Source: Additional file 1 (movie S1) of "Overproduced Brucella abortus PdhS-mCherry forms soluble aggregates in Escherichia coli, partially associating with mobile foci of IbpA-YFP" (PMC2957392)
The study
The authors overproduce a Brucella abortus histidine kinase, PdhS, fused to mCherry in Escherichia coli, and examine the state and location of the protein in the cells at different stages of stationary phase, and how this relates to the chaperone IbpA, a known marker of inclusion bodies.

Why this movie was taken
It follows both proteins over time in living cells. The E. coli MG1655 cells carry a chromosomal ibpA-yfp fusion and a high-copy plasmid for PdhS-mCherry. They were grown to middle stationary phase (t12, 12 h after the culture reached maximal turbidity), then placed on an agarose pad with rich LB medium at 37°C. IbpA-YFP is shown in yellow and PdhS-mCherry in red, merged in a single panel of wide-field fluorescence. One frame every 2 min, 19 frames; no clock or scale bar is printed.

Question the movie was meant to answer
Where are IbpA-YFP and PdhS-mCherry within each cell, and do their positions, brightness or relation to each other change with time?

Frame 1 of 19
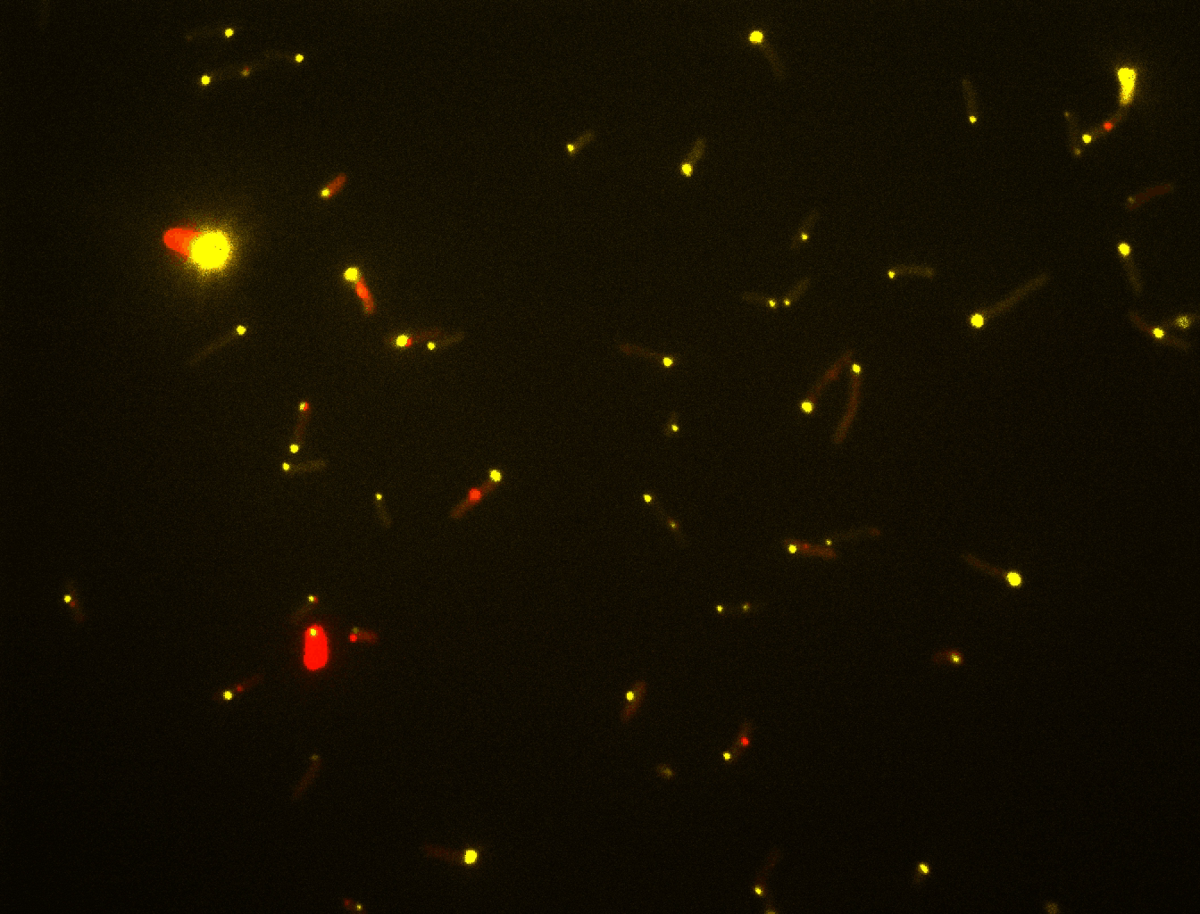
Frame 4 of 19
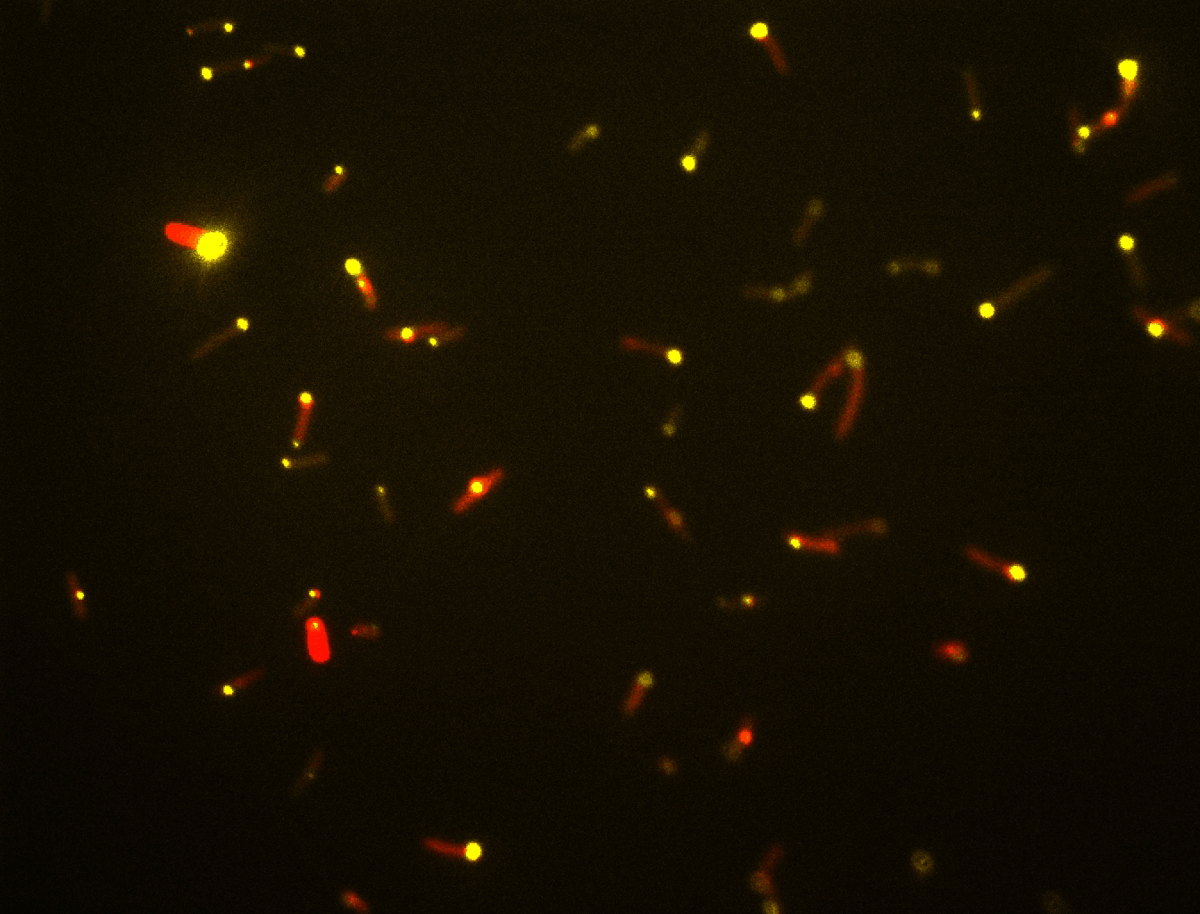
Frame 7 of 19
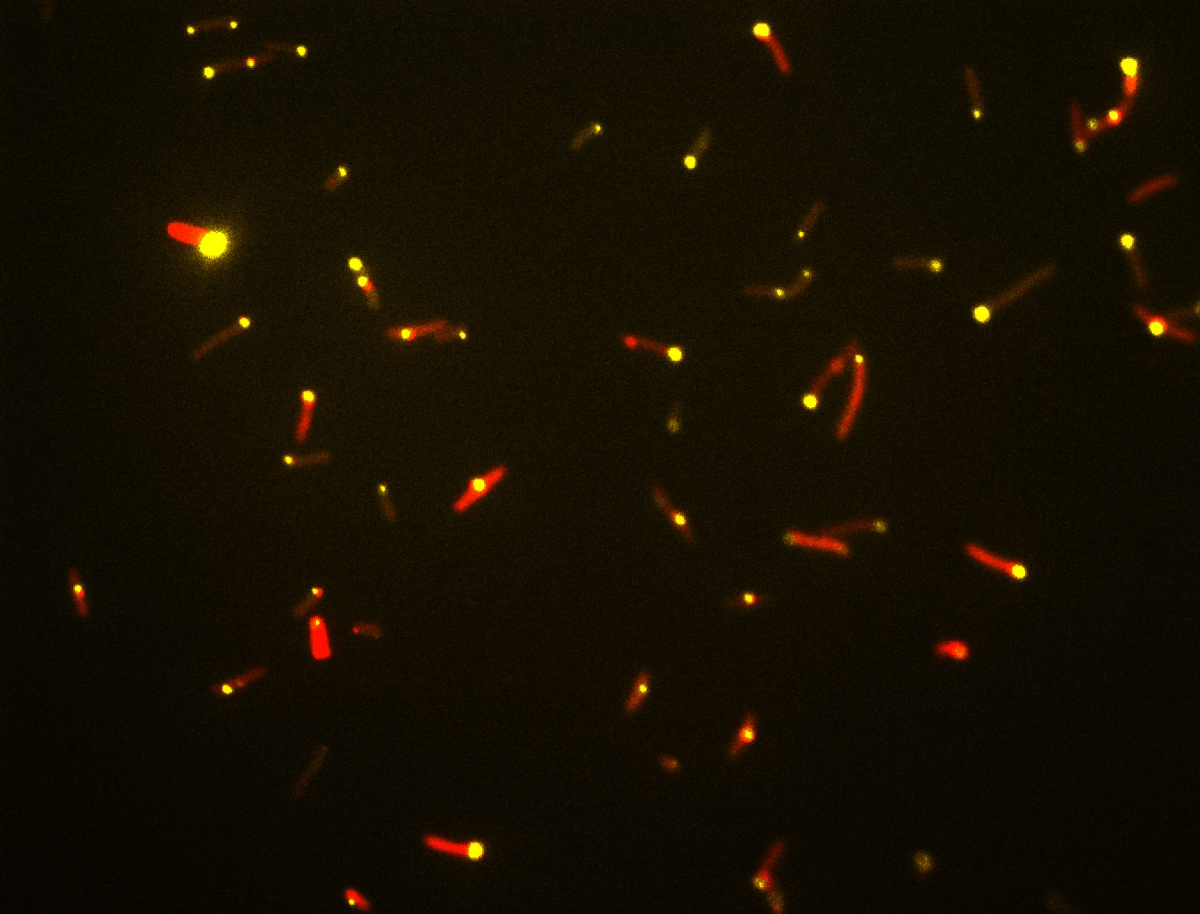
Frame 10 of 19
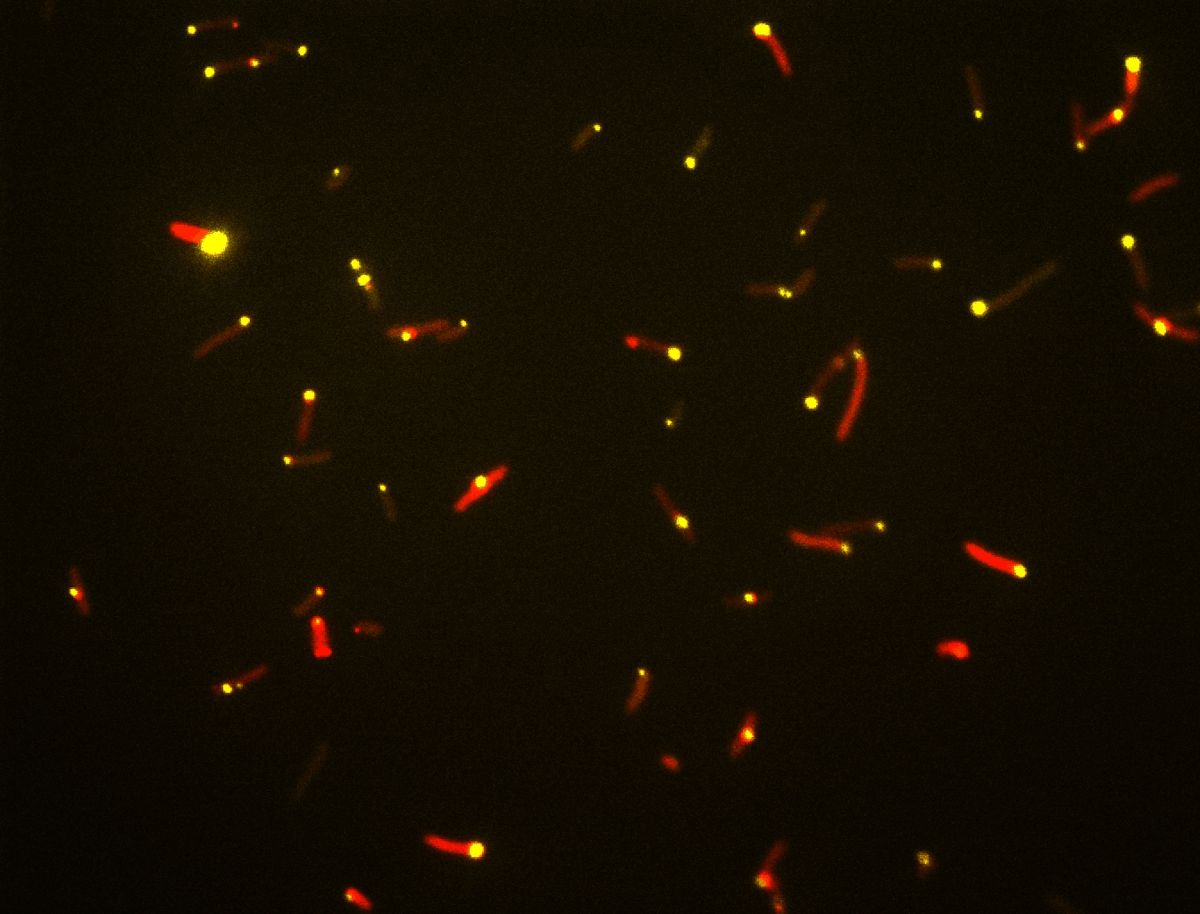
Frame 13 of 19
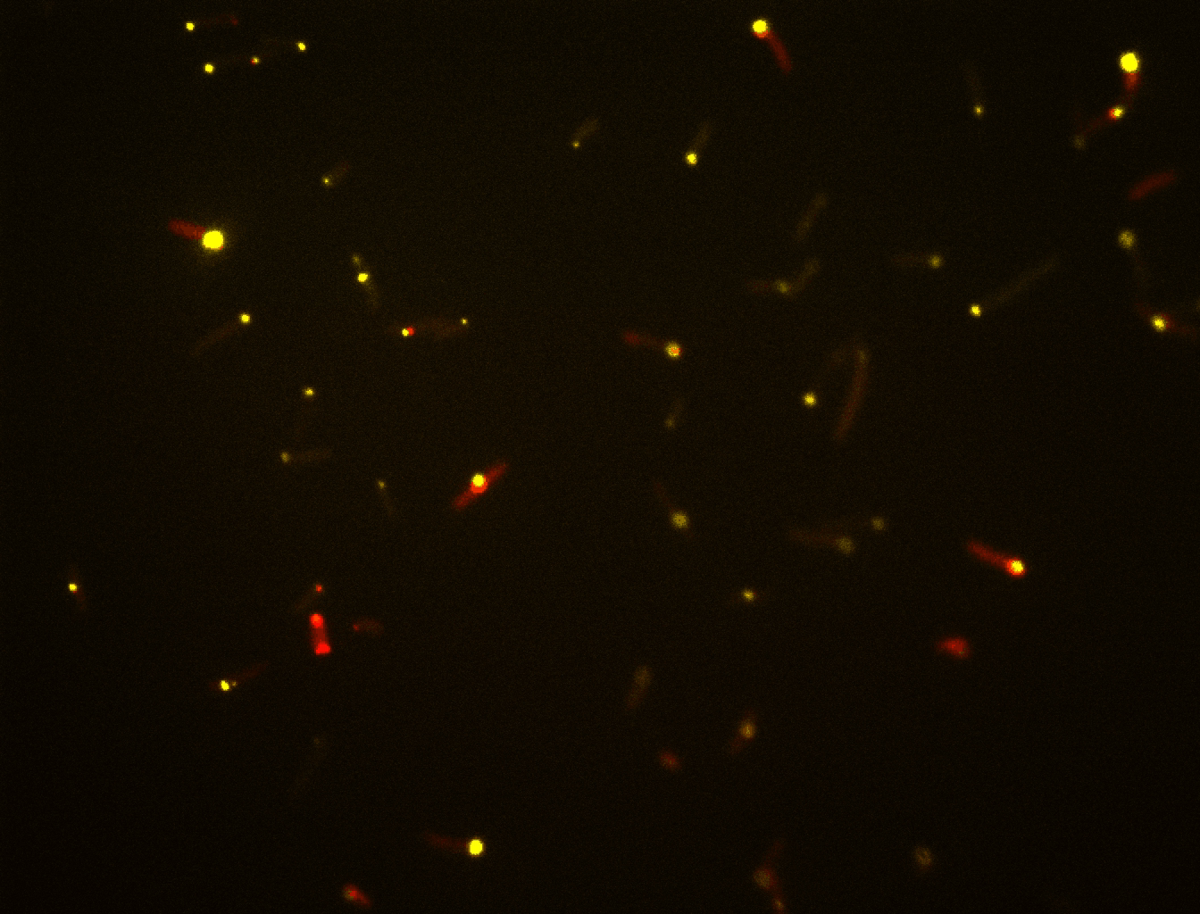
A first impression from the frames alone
The PdhS-bearing site gains IbpA even when it starts with the smaller IbpA focus. Seen: in the first cell the polar IbpA focus is clearly the larger one at the start, and the inner site shows mainly PdhS. An IbpA focus appears on the PdhS by about frames 3-4, grows through frames 7-10, and outlasts the polar focus, which shrinks to a trace by frames 13-14. In the second cell the end away from PdhS has the larger or equal IbpA focus in frame 1, is almost gone by frame 5, and the PdhS end grows. Simple size-driven coarsening predicts that the larger focus wins, so these cases point to preferential IbpA binding at PdhS. The large donor takes about 20 min to empty and the small one under 10 min, as expected if IbpA or tiny client particles leave gradually rather than the focus moving whole. IbpA family proteins are known to exchange subunits; that exchange occurs here is inference. This sharpens the notes, which left coarsening and PdhS affinity open.

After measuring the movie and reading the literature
Chaperone gathers at a second, initially dimmer site
In 7 of 11 hand-picked E. coli cells with a clump of the foreign protein PdhS lying apart from the main spot of the chaperone IbpA, that main spot faded over 10-25 minutes while a dimmer or new IbpA spot on the clump took over; whether the same molecules moved, and whether PdhS caused it, is untested.

What the claim most needs could not be run: photoconversion of one focus, unsaturated stacks, cells without PdhS. The one available test of transfer, conservation of total YFP, came out against it: sums rise and then fall, and the gain leads the loss in 6 of 8 cells.

IbpA is a small heat-shock chaperone that coats aggregated protein. The source paper says its foci roam the cell as units until they meet a PdhS aggregate. The first reader instead saw two foci coexist and the smaller, on PdhS, win.

The pixels confirm that. In cell A the polar focus is much the larger at frame 1 (71 saturated pixels against none); the inner PdhS site gains steadily, draws level at frame 9 and is larger at frame 11, with the separation fixed at 18-19 pixels. In cell B the end away from PdhS starts larger and is gone by frame 6 as the PdhS end brightens. Foci clip and early even frames are defocused, but the pattern holds in sharp frames before the film-wide fading.

Of 11 hand-picked cells with a separate PdhS site, 7 show such a handover, one moves its focus whole (the cell of Fig 5B), and three show none. Isolated foci mostly persist (22, median ratio 1.04); of six as dim as the small losers, five kept their signal and one fell to 0.60. Losers were chosen because they lost, so this shows that not all dim foci fade; it gives no frequency. Pooled loss and gain are anticorrelated (r = -0.56, P = 0.009), but not in A (+0.76, left out of the pool) or Fr (-0.06).

The cause is not established. Gno reverses without a detectable PdhS focus. Two cells carry bright PdhS foci that receive no IbpA through frame 12, and a third keeps both foci. In T1 red appears at the losing pole as the yellow leaves, showing that saturated yellow can hide PdhS. In these cells PdhS is not sufficient and, on one example, not necessary.

Transfer of molecules is inference. New IbpA loading one aggregate while another dissolves remains a serious rival; unresolved small particles are a variant of transfer.

The paper reports the endpoint, not the graded handover or the cells that fail. Dynamic binding and release of these chaperones is known from biochemical models, and IbpA-labelled aggregates are known to diffuse as particles. What is left as new is a graded handover to the dimmer site in 7 of 11 cells of one film, mechanism open.

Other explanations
1) Independent processes (about 0.3): the old deposit dissolves in rich medium while newly made IbpA-YFP loads another aggregate. FOR: sums rise; gain leads loss in 6 of 8; one dim isolated focus fell to 0.60. AGAINST: 5 of 6 dim isolated foci persist; pooled coupling.
2) Whole-focus movement to PdhS, the paper's account (about 0.1 as sole account). FOR: seen in 1 of 11 (Mid, in transit at f2); E and Fr donors wander. AGAINST: both foci coexist for several frames in 7 of 11. Repeated hops of small pieces between 2-min frames are not excluded.
3) Focus, bleaching or display artefact (under 0.05). FOR: alternating defocus, clipping, fading after f12. AGAINST: present in odd frames before f12 with the other focus of the cell sharp.
4) mCherry bleed-through (under 0.03). AGAINST: Hneg and Vneg have bright red foci with flat green (21-42); in A green rises as red falls.
5) A site property other than PdhS (aggregate age, unlabelled client, position) picks the winner, compatible with the leading account. FOR: Gno, and 3 of 11 PdhS sites that do not take over. Not excluded.

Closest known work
Nearest: PMC2957392 (opened; source): IbpA foci reach PdhS by moving. Left as new: graded two-site handover in 7 of 11 cells, and 3 of 11 plus Gno that do not follow PdhS.
PMC8155344 (passages opened): review; sHsps dynamically bind and dissociate from assemblies, competing with Hsp70. Same principle, biochemical models, not transfer between two deposits in a cell.
PMC3636022 (passages opened): IbpA-YFP aggregates in MG1655 diffuse passively and merge on meeting in the model; no graded exchange.
PMC12509322 (passages opened): in vitro IbpAB single-particle study; passages found do not treat transfer between deposits.
PMC5966378 and PMC7010813 (abstracts only): dynamic DnaK-IpaC polar complexes by FRAP; ibpA-yfp inclusion bodies under heat or pressure.
Searches found no report of IbpA draining from one focus to a dimmer one; weak evidence of absence.

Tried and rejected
Even frames (defocused) and frames 13-19 (film-wide fading) for intensity. Kymographs of cells C to Vneg in a check had misplaced coordinates; redone in a check. YFP conservation: failed, sums rise then fall and foci clip. Gain following loss: failed, gain leads in 6 of 8. Bleed-through: rejected by Hneg and Vneg. General bleaching or dissolution: opposed by 5 of 6 dim isolated foci, one fell to 0.60. Two apparent isolated losses were shuttling foci. That donor size sets emptying time rests on two cells and was not tested.

